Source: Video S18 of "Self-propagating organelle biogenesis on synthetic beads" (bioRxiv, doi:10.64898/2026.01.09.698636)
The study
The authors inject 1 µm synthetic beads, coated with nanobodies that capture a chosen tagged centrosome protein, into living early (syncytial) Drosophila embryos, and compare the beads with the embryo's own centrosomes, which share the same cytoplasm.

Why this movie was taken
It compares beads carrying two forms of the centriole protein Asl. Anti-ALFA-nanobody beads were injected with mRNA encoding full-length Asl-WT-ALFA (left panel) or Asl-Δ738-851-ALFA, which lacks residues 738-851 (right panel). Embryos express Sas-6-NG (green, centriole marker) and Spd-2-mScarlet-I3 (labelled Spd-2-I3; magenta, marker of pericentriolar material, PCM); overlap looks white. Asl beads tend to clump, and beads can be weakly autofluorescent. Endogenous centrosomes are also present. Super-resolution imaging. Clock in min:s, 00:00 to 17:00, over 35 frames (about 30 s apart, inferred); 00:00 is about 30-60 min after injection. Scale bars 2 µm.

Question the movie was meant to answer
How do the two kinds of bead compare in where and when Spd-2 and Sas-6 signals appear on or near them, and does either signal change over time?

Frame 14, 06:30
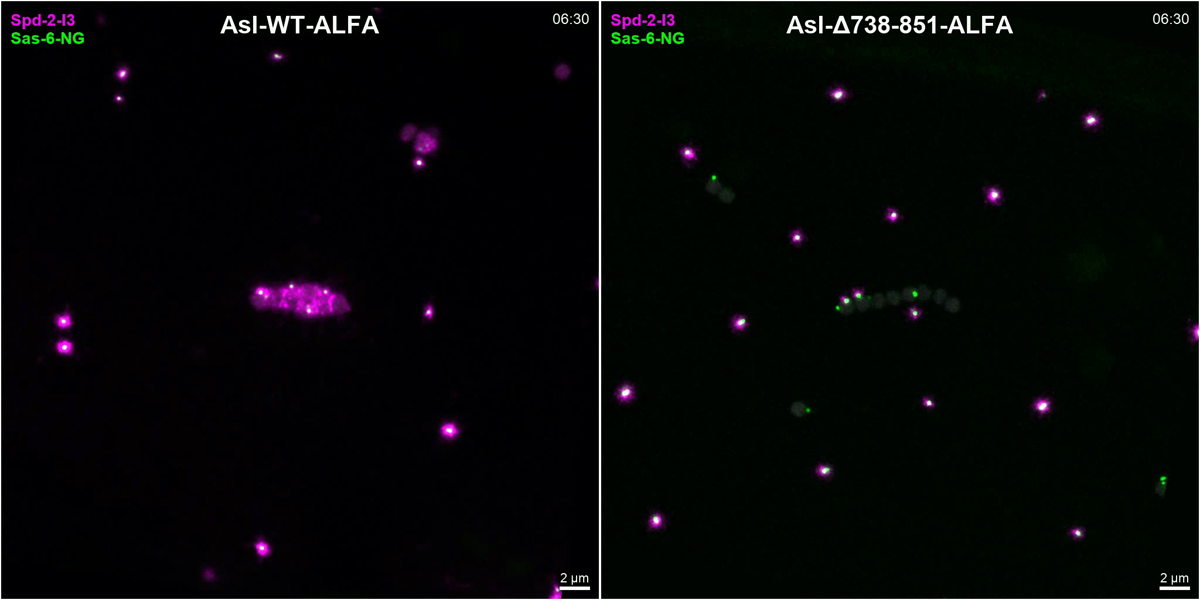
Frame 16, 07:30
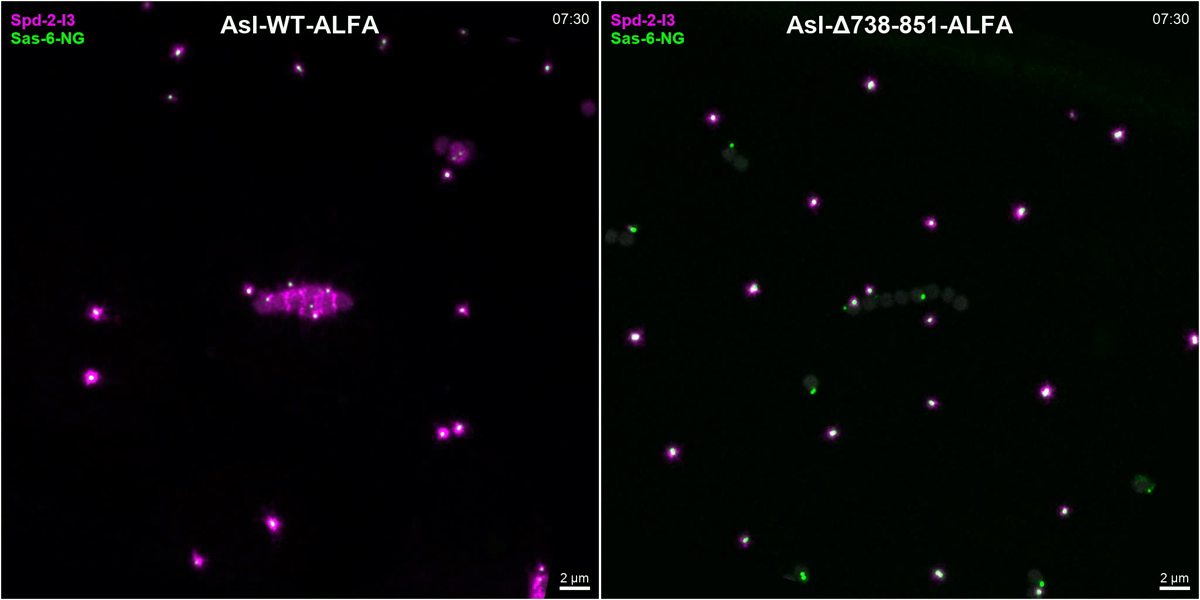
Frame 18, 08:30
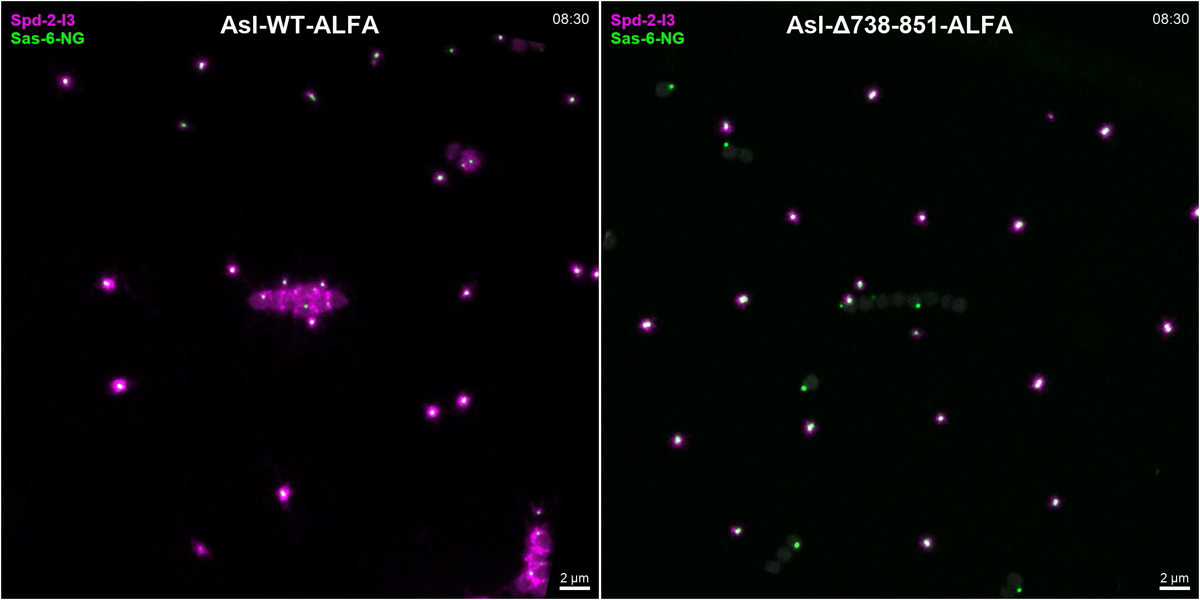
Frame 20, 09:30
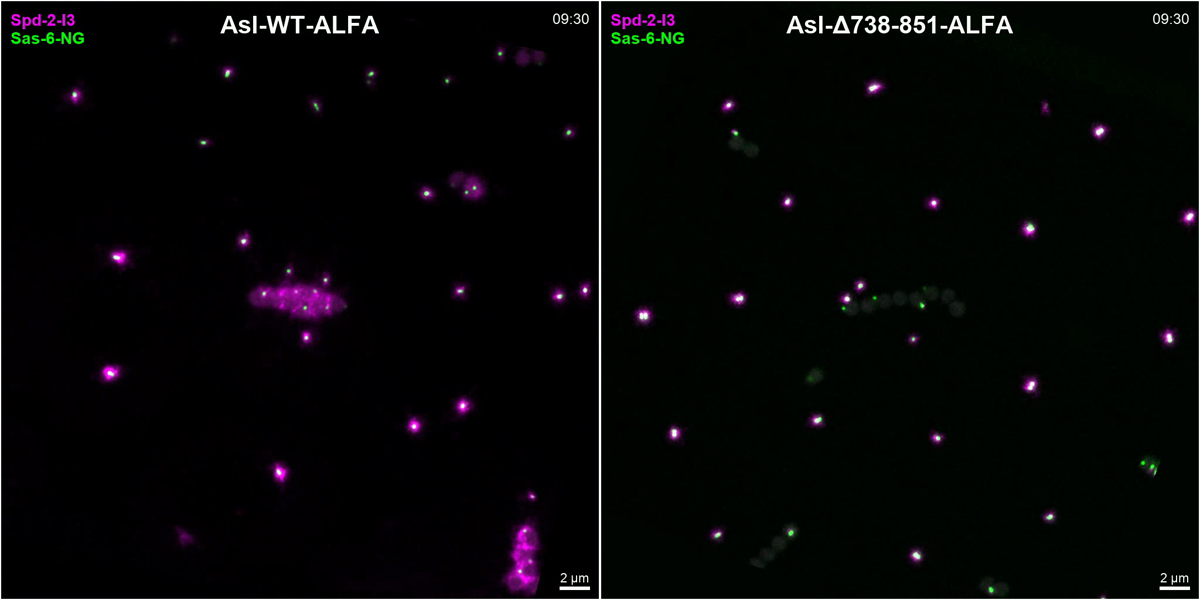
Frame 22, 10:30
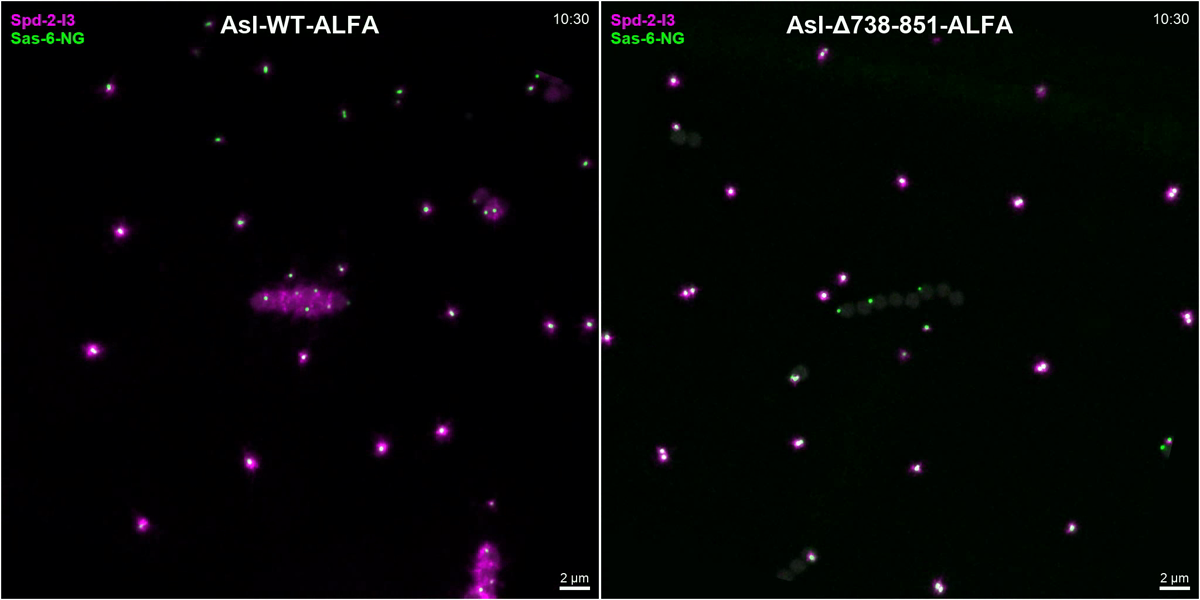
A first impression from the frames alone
The Spd-2-rich outer body leaves while a Spd-2-poor Sas-6 focus stays beneath it on the bead, usually one for one. Seen: at several sites a focus resolves into an outer body, usually carrying Spd-2, and an inner Sas-6 focus against the bead with little Spd-2 of its own. Only the outer one leaves. In the WT clump four sites do this between frames 14 and 20, each losing one body and keeping one focus. Known: the older centriole of a pair normally holds more PCM. Inference: if this is a pair, the older member leaves and the younger stays bound to Asl on the bead. Alternatively the bead is the mother and starts the next Sas-6 focus before the last one has left. In the second case the bead would bypass the usual rule that a mother must lose its engaged daughter before starting another. The two models predict different ages for the inner focus.

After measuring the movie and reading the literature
Beads seed a new centriole as one leaves
When a centrosome-like particle pulls away from an Asl-coated bead, a dim spot of the centriole protein Sas-6 usually appears near the vacated place and then brightens, so the spot left behind looks more like the next particle starting than half of a pair that split.

Beads coated with Asl act as stand-in mother centrioles and shed centrosome-like particles. The first reader saw particles leave while a Sas-6 spot stayed beneath, and asked whether an old/young pair was splitting or the bead was already starting the next particle.

The tests that would settle this, dating the Sas-6 and resolving depth, cannot be run here. S16, the closest replicate, did not clearly repeat the pattern, and S20 supports it only by eye.

What is seen: in one WT clump, 4 of 4 bodies leaving in frames 14-20 have a Sas-6 focus left inward, about 0.5 µm away when first listed. The small mutant bead does the same at frames 25-27. Including the earlier release at the tip, 3 of 5 seats are refilled within 3 px and 4 of 5 within about 5 px, closer than random placement gives (P about 0.01 by count). Bead geometry could explain part of that.

Brightness favours a new start. All 6 WT foci first appear dimmer than later, 4 of 6 below one quarter. The top-right focus climbs from 310 to 2852 while its departing partner, unsaturated in frames 15-17, does not lose Sas-6. The tip stays empty for about 4.5 min and then refills, and a sixth focus grows where no body had been. Against this, only 4 of 6 show a significant steady rise; left and top-left do not. Left and bottom start at about half their later brightness, from a saturated spot, so a split is not excluded there. The top-left focus, 9.6 px off, may be a neighbour. Direct evidence against splitting thus comes from 1 of the 4 sites in the window, plus the tip and the sixth focus. Strict one-for-one replacement fails.

Low Spd-2 cannot be judged on WT beads, which carry Spd-2 themselves. In the mutant, new chain foci start at red 6-22 and one gains Spd-2 as it brightens, which fits youth but does not prove it.

No known rule needs to be broken: human mothers can reduplicate with a daughter about 80 nm away, and fly daughters add Sas-6 steadily in early S phase.

The paper shows the left-behind foci in Figure 6C and says Plk4 and Sas-4 essentially continuously mark the production site. In the passages read, I did not find the succession timed or the split tested. What is left as mildly new is the timing and apparent reuse of bead spots, counted in one clump. Photoconverted Sas-6 would decide it.

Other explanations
1. A pair splits and the younger member stays: about 14%. For: left and bottom resolve from one saturated spot and start at about half their later brightness, so splitting is not excluded there. Against: top-right adds Sas-6 without loss by the outer body; the tip leaves an empty seat; botR has no parent body.
2. Inner foci are neighbours uncovered by movement: about 10% overall, likely at top-left (9.6 px, faint earlier spot) and for several mutant chain foci. Against: left, bottom and tip sit 1-3 px from the old seat.
3. The departing body makes the focus as its own daughter, which sticks to the bead: about 2%. Against: separation of about 0.5 µm; tip and botR have no body beside them.
4. Focus, display or bleaching: about 4% for the set. One-frame dips (left, f24) show focus loss occurs, but other bodies in the same frames stay flat while successors brighten.
Bypass of the engagement block (a sub-reading, not needed): the body is already about 0.5 µm away when the successor is resolved, against about 80 nm at which human mothers can reduplicate. An earlier start, unresolved, cannot be ruled out.

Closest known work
Nearest, the source preprint (passages and figures opened): continuous Plk4/Sas-4 marking of CLiP sites on beads. What is left as new: Sas-6 successor growth timed against departure, and measured seat reuse, in one clump.
PMC5881511 (opened): fly daughters add Sas-6 linearly in early S phase, then plateau. Same growth pattern; natural mothers, not beads.
PMC4560806 (opened): human mothers reduplicate with the first daughter about 80 nm away. Same distance logic; different cell and platform.
PMC4918730 (abstract only): fly daughters organise centrosomes only after mitotic conversion.
PMC7327525 (abstract only): Plk4 oscillation times daughter growth.
PMC10659181 (abstract only): Turing model of Plk4 site choice; does not address reuse.

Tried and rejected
Strict one-for-one: rejected (tip gap, botR without predecessor, top-left and mutant offsets). Spd-2-poor in WT: not measurable. Split pair: rejected at top-right only; still open at left and bottom. My first figure of 4 of 5 seats within 4 px: corrected to 3 of 5 within 3 px and 4 of 5 within about 5 px after a check. Automatic timing of free centrosome pairs: failed, label text was detected as spots. S16 as a replicate: not accepted. Ageing foci from Sas-6 plateaus: abandoned because of display saturation.

